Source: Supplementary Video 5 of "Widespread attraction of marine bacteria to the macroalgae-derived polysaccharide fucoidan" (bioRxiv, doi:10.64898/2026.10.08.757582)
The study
The authors use microfluidic assays to test whether and how motile marine bacteria respond to fucoidan, a large sulfated polysaccharide released by brown macroalgae, at different concentrations.

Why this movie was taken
It follows bacteria over time in a three-inlet gradient generator. Fucoidan in artificial seawater (top inlet), bacteria in artificial seawater (centre inlet) and artificial seawater alone (bottom inlet) flow side by side at a 4:1:4 ratio; the flow is then stopped and fucoidan diffuses across the channel. The strain is most likely wild-type Pseudoalteromonas sp. ASV16. The caption gives no condition; from the video order it is probably fucoidan from Laminaria hyperborea at 1, 0.1 or 0.001 mg/mL, perhaps 0.1, but this is unsure. Each black dot is one bacterium located by image analysis of phase-contrast images (10x), not a fluorescent marker. Axes are in mm (X 0 to 1 along the channel; Y 0 to 0.9 across it, 0 at the top). The fucoidan side is presumably the top. The printed clock runs from 0 to 600 s; imaging was at 1 frame per second.

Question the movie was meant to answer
Does the distribution of bacteria across the channel change over time in this fucoidan gradient, and if so, when and in which direction?

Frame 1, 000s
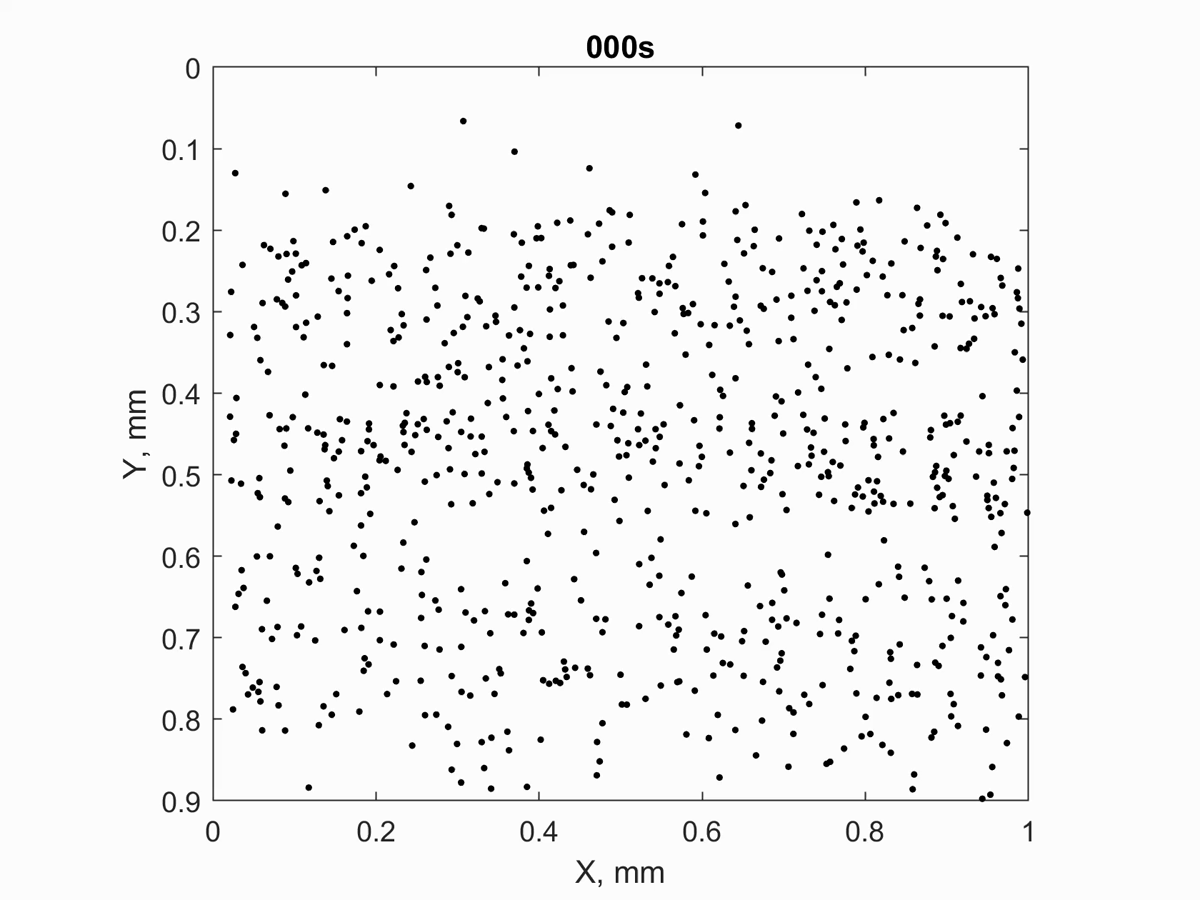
Motile marine bacteria, probably *Pseudoalteromonas* ASV16, are about to be tested for whether they bias their swimming along a fucoidan gradient. In related marine bacteria, a polar flagellum drives runs and reversals at tens of micrometres per second, and chemoreceptors compare concentrations over time to lengthen runs in favourable directions. A strain of this name responds more strongly to large laminarin polymers than to their small fragments [PMC10700628], so a polysaccharide is a credible cue. Fucoidan is a large polymer that should diffuse slowly, so its gradient probably stays steepest near mid-channel for minutes, while a swimmer could cross the channel much faster. The cells could move toward it, move away or ignore it. Viscosity, diffusiophoresis or smaller accompanying molecules could also shift cells.

At time zero the population is already dispersed well beyond the roughly 0.1 mm central stream expected from the 4:1:4 inlets, probably because cells swam outward before or as flow stopped. A denser band at about 0.43–0.55 mm likely preserves that stream. The two flanks hold nearly equal numbers, about 280 cells on the presumed fucoidan side and 270 on the plain-seawater side. They differ in shape: fucoidan-side cells are packed at 0.2–0.4 mm with the outer 0.15 mm nearly empty, whereas seawater-side cells reach closer to their edge. The flanks therefore start balanced in number, and this is the baseline for later change.

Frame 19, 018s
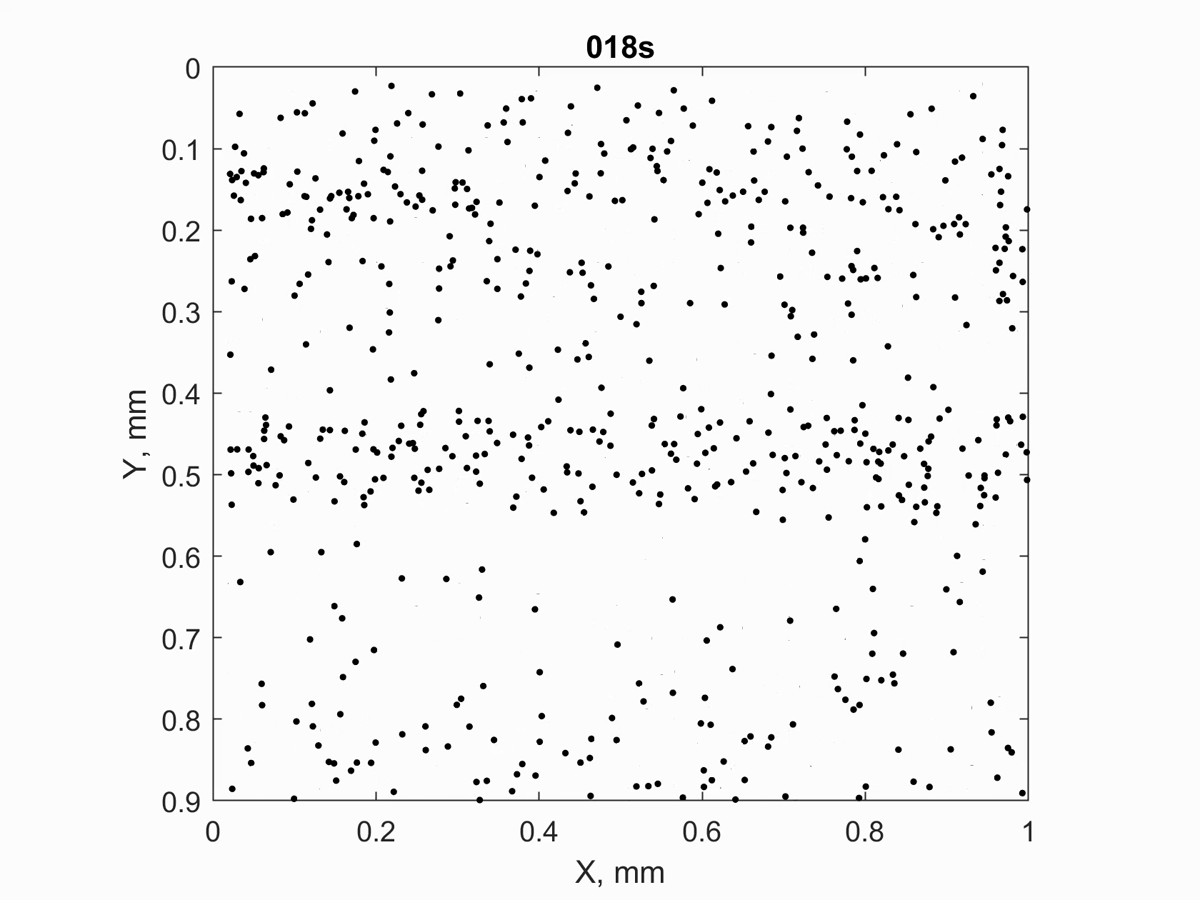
The bacteria split into two behaviours: many move outward on both flanks, while a central group stays put across the channel. On the presumed fucoidan side, the bulk shifts from about 0.2–0.4 to 0.1–0.25 mm, and some cells approach the edge. On the seawater side, cells clear 0.6–0.7 mm and those remaining lie mostly nearer the far edge. The populations advance at roughly 5–7 µm/s, slow for net swimming by such bacteria but plausible.

Random diffusion from the centre would not hollow out the zones beside it, so the mobile cells probably make long, persistent outward runs; residual sideways flow, or avoidance of oxygen-poor or waste-rich water in the dense stream, could also contribute. The band at 0.43–0.55 mm keeps its place across the channel while its clusters drift together along it by about 3 µm/s, as expected of suspended, mostly non-swimming cells carried by residual flow.

The flanks are already diverging: the fucoidan side keeps about 285 cells, while the seawater side falls to less than half of its starting number. Because cells move outward in both directions and total detections drop by about a fifth, losses at the edge or out of focus could mimic bias, so this is not yet clear attraction.

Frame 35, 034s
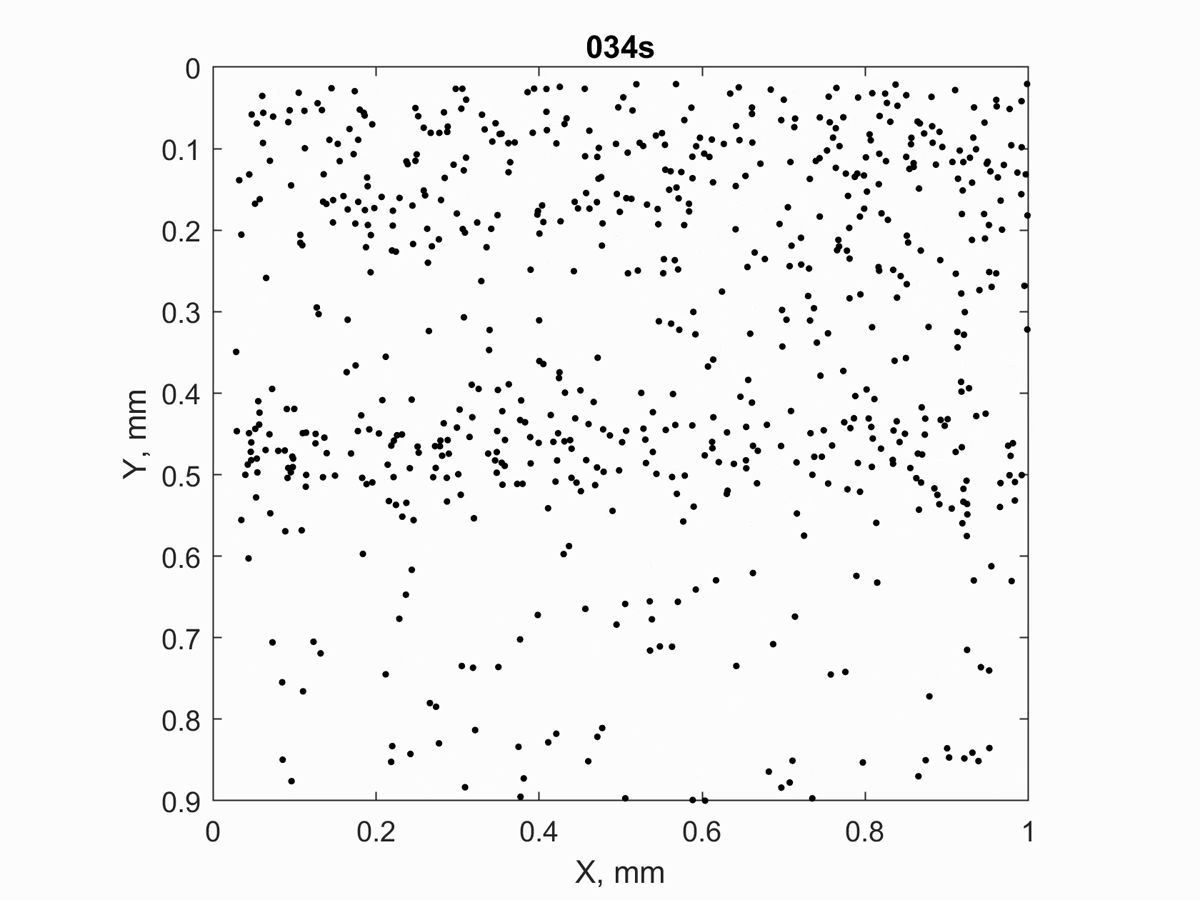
The bacteria are now gathering on the fucoidan side, a clear asymmetry that suggests a directed response. Cells there spread up to the edge, and the outer 0.1 mm more than doubles, from about 50 to 120 cells, while 0.25–0.4 mm stays thin. On the seawater side, cells near the far edge fall by half, while numbers just beyond the band hold steady and those in between thin.

So the seawater group does not accumulate at its edge. Its cells probably reverse or turn there, and some may swim back across the centre, consistent with longer runs up a fucoidan gradient. The fucoidan side gains about 90 cells, more than twice the number lost from the seawater side, so some gain must be swimmers coming back into focus or into the detected area. Cells already swimming outward would also reach the edge without sensing fucoidan.

The central band persists, its clusters still drifting together along the channel at about 3 µm/s, as suspended non-swimmers in residual flow should.

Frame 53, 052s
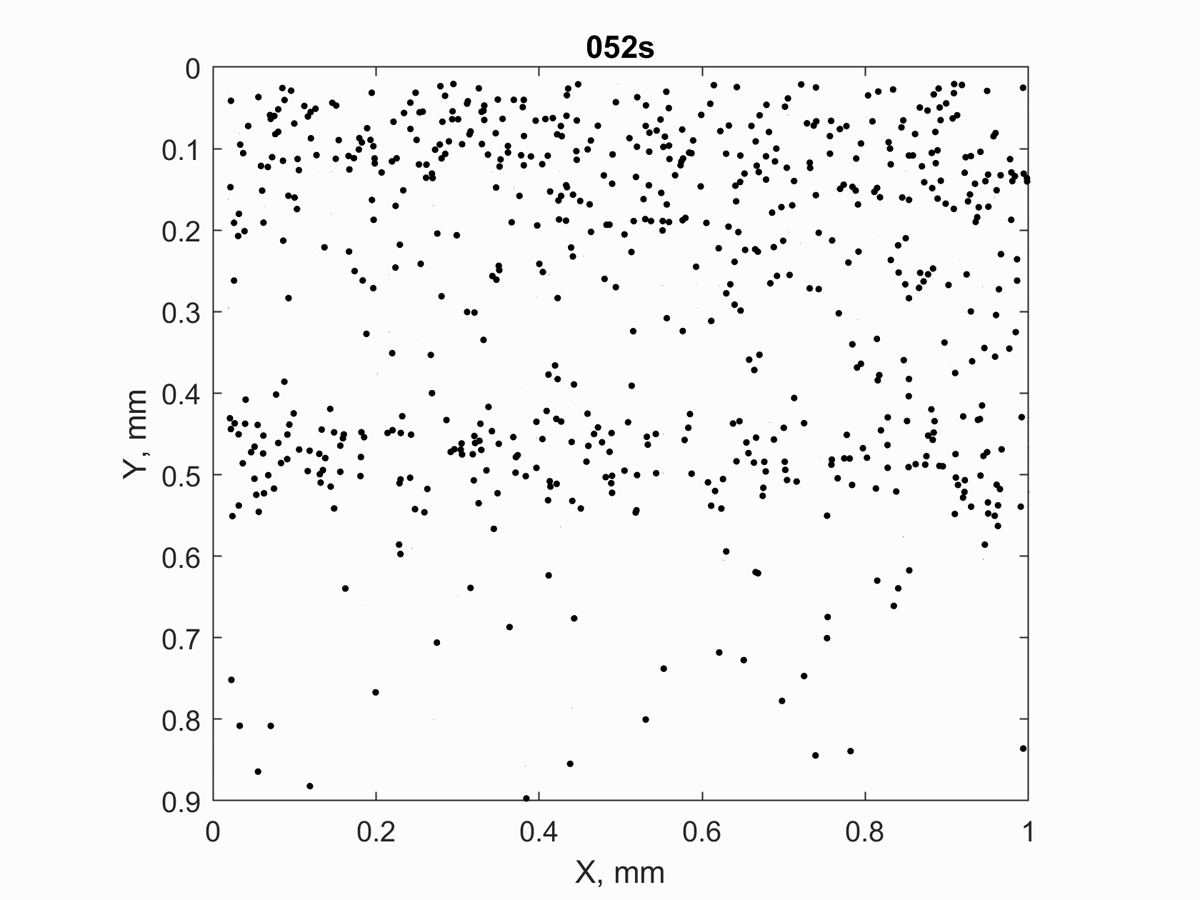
The bacteria on the presumed fucoidan side are now being retained, while the seawater side keeps losing them. After reaching the edge, the fucoidan-side population stays concentrated within about 0.2 mm of it, its inner margin wavering but not retreating to the centre. Seawater-side cells fall by more than half, to about 30. The far edge empties first and the last ones lie nearest the band, as expected if they turn back and cross the centre. The fucoidan side gains some 20–40 cells over the same time, similar in size to that loss, so transfer between flanks is a reasonable reading, although the counts fluctuate by a comparable amount.

Wall trapping alone should hold cells at both edges, so this difference strengthens the case for attraction. Yet a slowly diffusing polymer should still be nearly uniform in the outer 0.2 mm, where cells would have little gradient to follow; a faster-diffusing companion molecule, mixing as flow stopped, or slower swimming there could explain the crowding.

The central band persists, its clusters still drifting at about 2 µm/s, again fitting suspended, non-swimming cells.

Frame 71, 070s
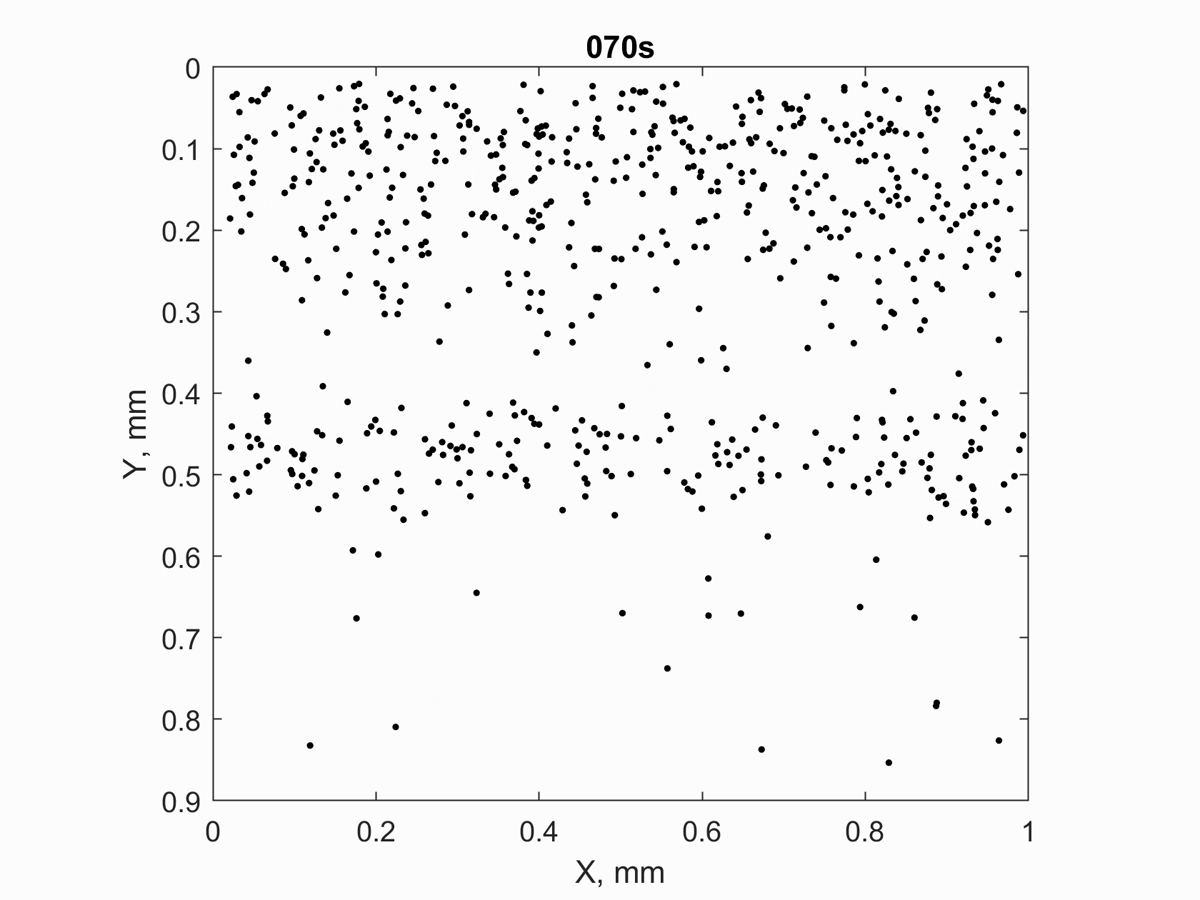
The fucoidan-side bacteria are still accumulating and have not yet begun to leave the edge. The outer 0.1 mm rises from about 140 to 165 cells and the whole flank gains about 50, while 0.2–0.3 mm fills slightly and 0.3–0.4 mm thins further, to about 25 cells. The inner margin of the crowd stays near 0.2–0.22 mm for most of the interval and only starts to move inward at about 66–70 s.

This looks like the crest of an arriving wave of swimmers held on the fucoidan side. The sparse zone next to the band could be the trough behind that wave, or the place where biased cells cross a steep gradient quickly. Seawater-side cells dwindle to about 20 or fewer and do not rebuild their numbers; the flanks now differ more than tenfold in density.

The central band neither widens nor shifts sideways, but its clusters reverse their drift along the channel, moving back about 30 µm. Residual flow is therefore wandering, not steadily dying away. Bulk sideways flow or diffusiophoresis should have displaced these probably non-swimming cells across the channel too, so active swimming better explains the asymmetry. The fucoidan profile itself remains unseen.

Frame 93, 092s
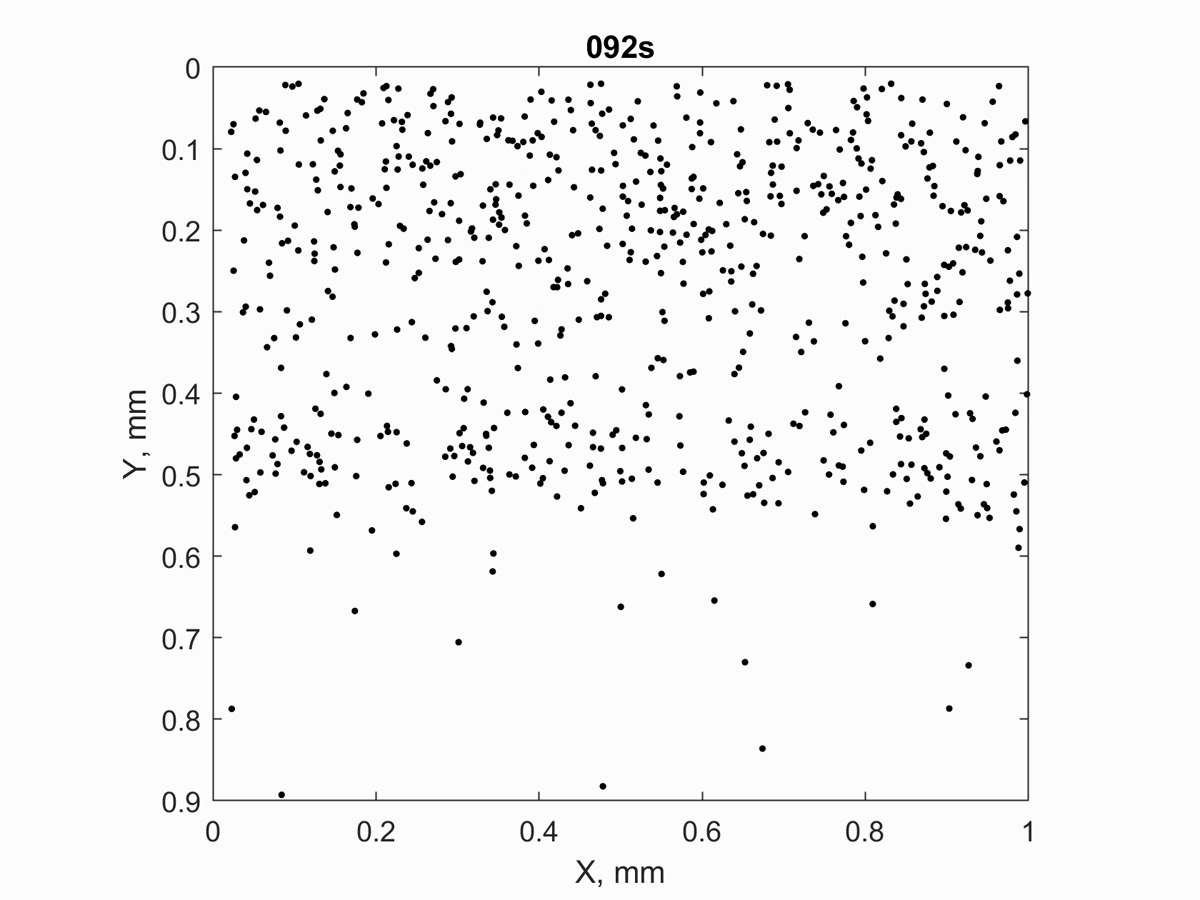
The fucoidan-side bacteria now spread inward from the edge toward the central band, but few go beyond it. The gap at 0.3–0.4 mm more than doubles in occupancy, mostly after about 80 s, while the outer 0.1 mm thins and the density evens out from the edge to about 0.3 mm. The population's inner margin advances about 2–3 µm/s, fitting swimmers that rebound from the edge and mix.

This favours a passing trough between waves of swimmers as the cause of the sparse gap, over rapid crossing of a steep gradient. Fucoidan diffusing toward the centre could also widen the favourable region, but its profile is unseen.

The flank as a whole still gains cells, reaching nearly 500, and the seawater side holds fewer than 20, a more than twentyfold difference in density. That could reflect turning back at mid-channel, or simply too little time to cross.

Clusters in the central band change direction again at about 80 s and resume their original drift along the channel at roughly 1 µm/s, so this slow residual flow wanders without carrying cells sideways.

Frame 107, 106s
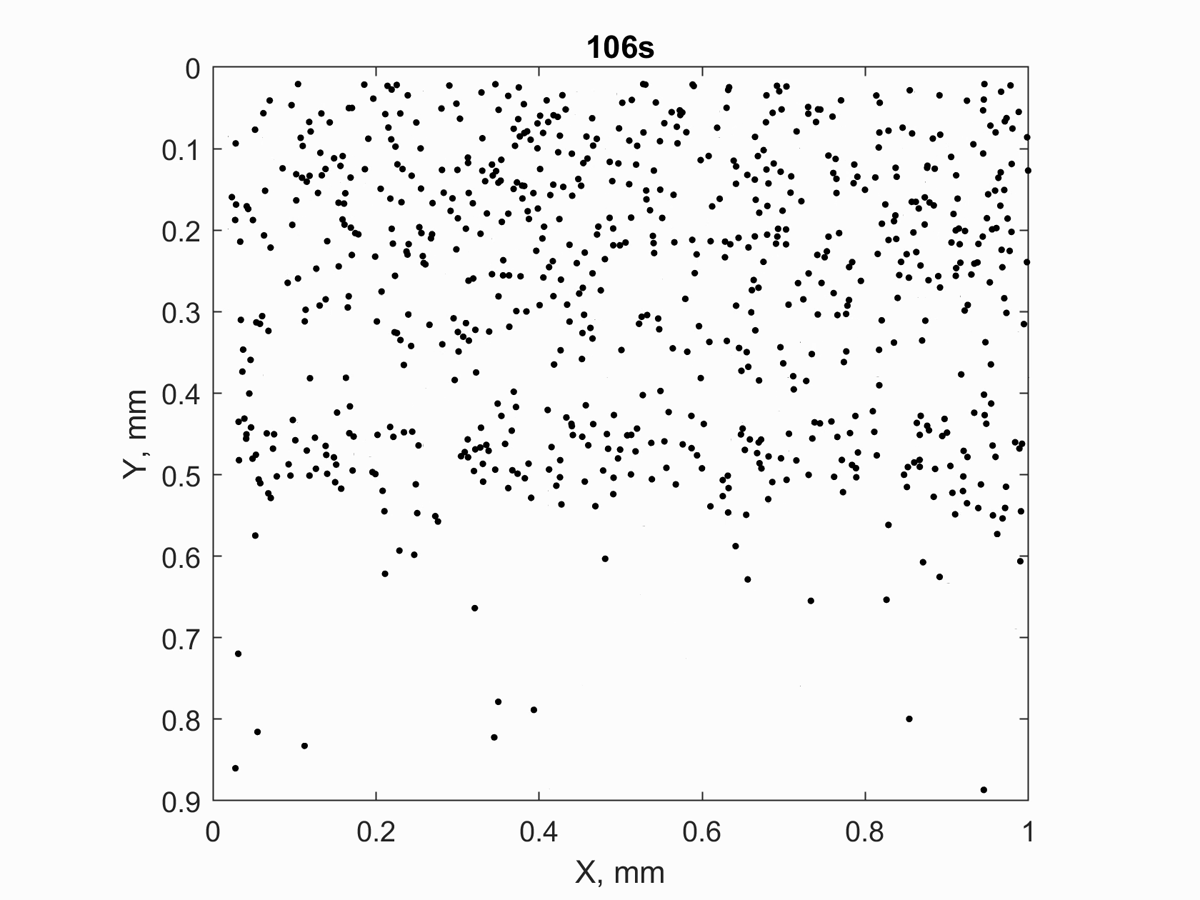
The fucoidan-side bacteria keep advancing slowly toward the centre while the whole flank holds steady at nearly 500 cells. They remain fairly even from the edge to about 0.3 mm, and 0.35–0.42 mm, still sparser, gains slightly, from the low thirties to about 40. The population's midpoint creeps inward at roughly 1 µm/s. Individual dots rearrange almost completely between sampled moments, so this is a shifting balance of swimmers moving in both directions, not cells at rest.

Gradual mixing by runs and reversals is enough to explain this creep. The seawater side is different: it fluctuates around 10–20 cells with no build-up, so hardly any swimmers continue beyond the band. Cells may shorten runs or reverse as they swim down the fucoidan gradient near mid-channel, but 14 s is short, and the mixing front may simply not have arrived.

Central-band clusters keep their arrangement and drift along the channel at about 1 µm/s, again as expected of non-swimming cells, which do not share the asymmetry.

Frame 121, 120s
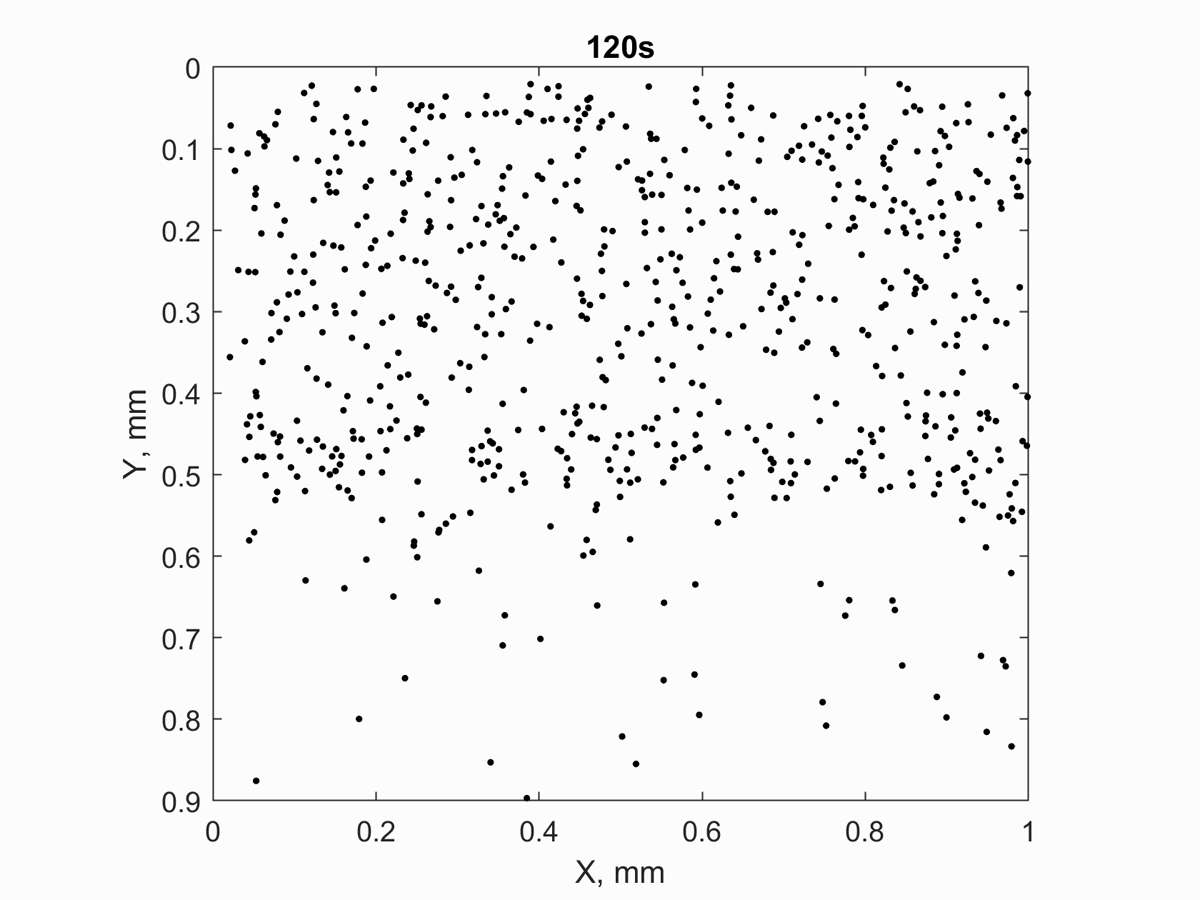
The fucoidan-side bacteria are still mixing toward the centre and are just beginning to leak past it. The 0.35–0.42 mm zone gains perhaps a third more cells, while the 0.1–0.2 mm zone thins, leaving density fairly even from the edge almost to the central band. Gradual spreading by runs and reversals is enough, although fucoidan diffusing inward could also widen the favoured region.

The sharp asymmetry now lies just beyond the central band. Seawater-side cells double from about 18 to 39, with most of the new ones just past the band and the clearest step in the final seconds. They now exceed any count since about 50 s, which suggests that the first swimmers are crossing. The flanks still differ nearly tenfold, so the delay in crossing fits either biased turning back at mid-channel or the slow arrival of the mixing front.

Central-band clusters keep their shape and drift less than 1 µm/s, as non-swimmers should.

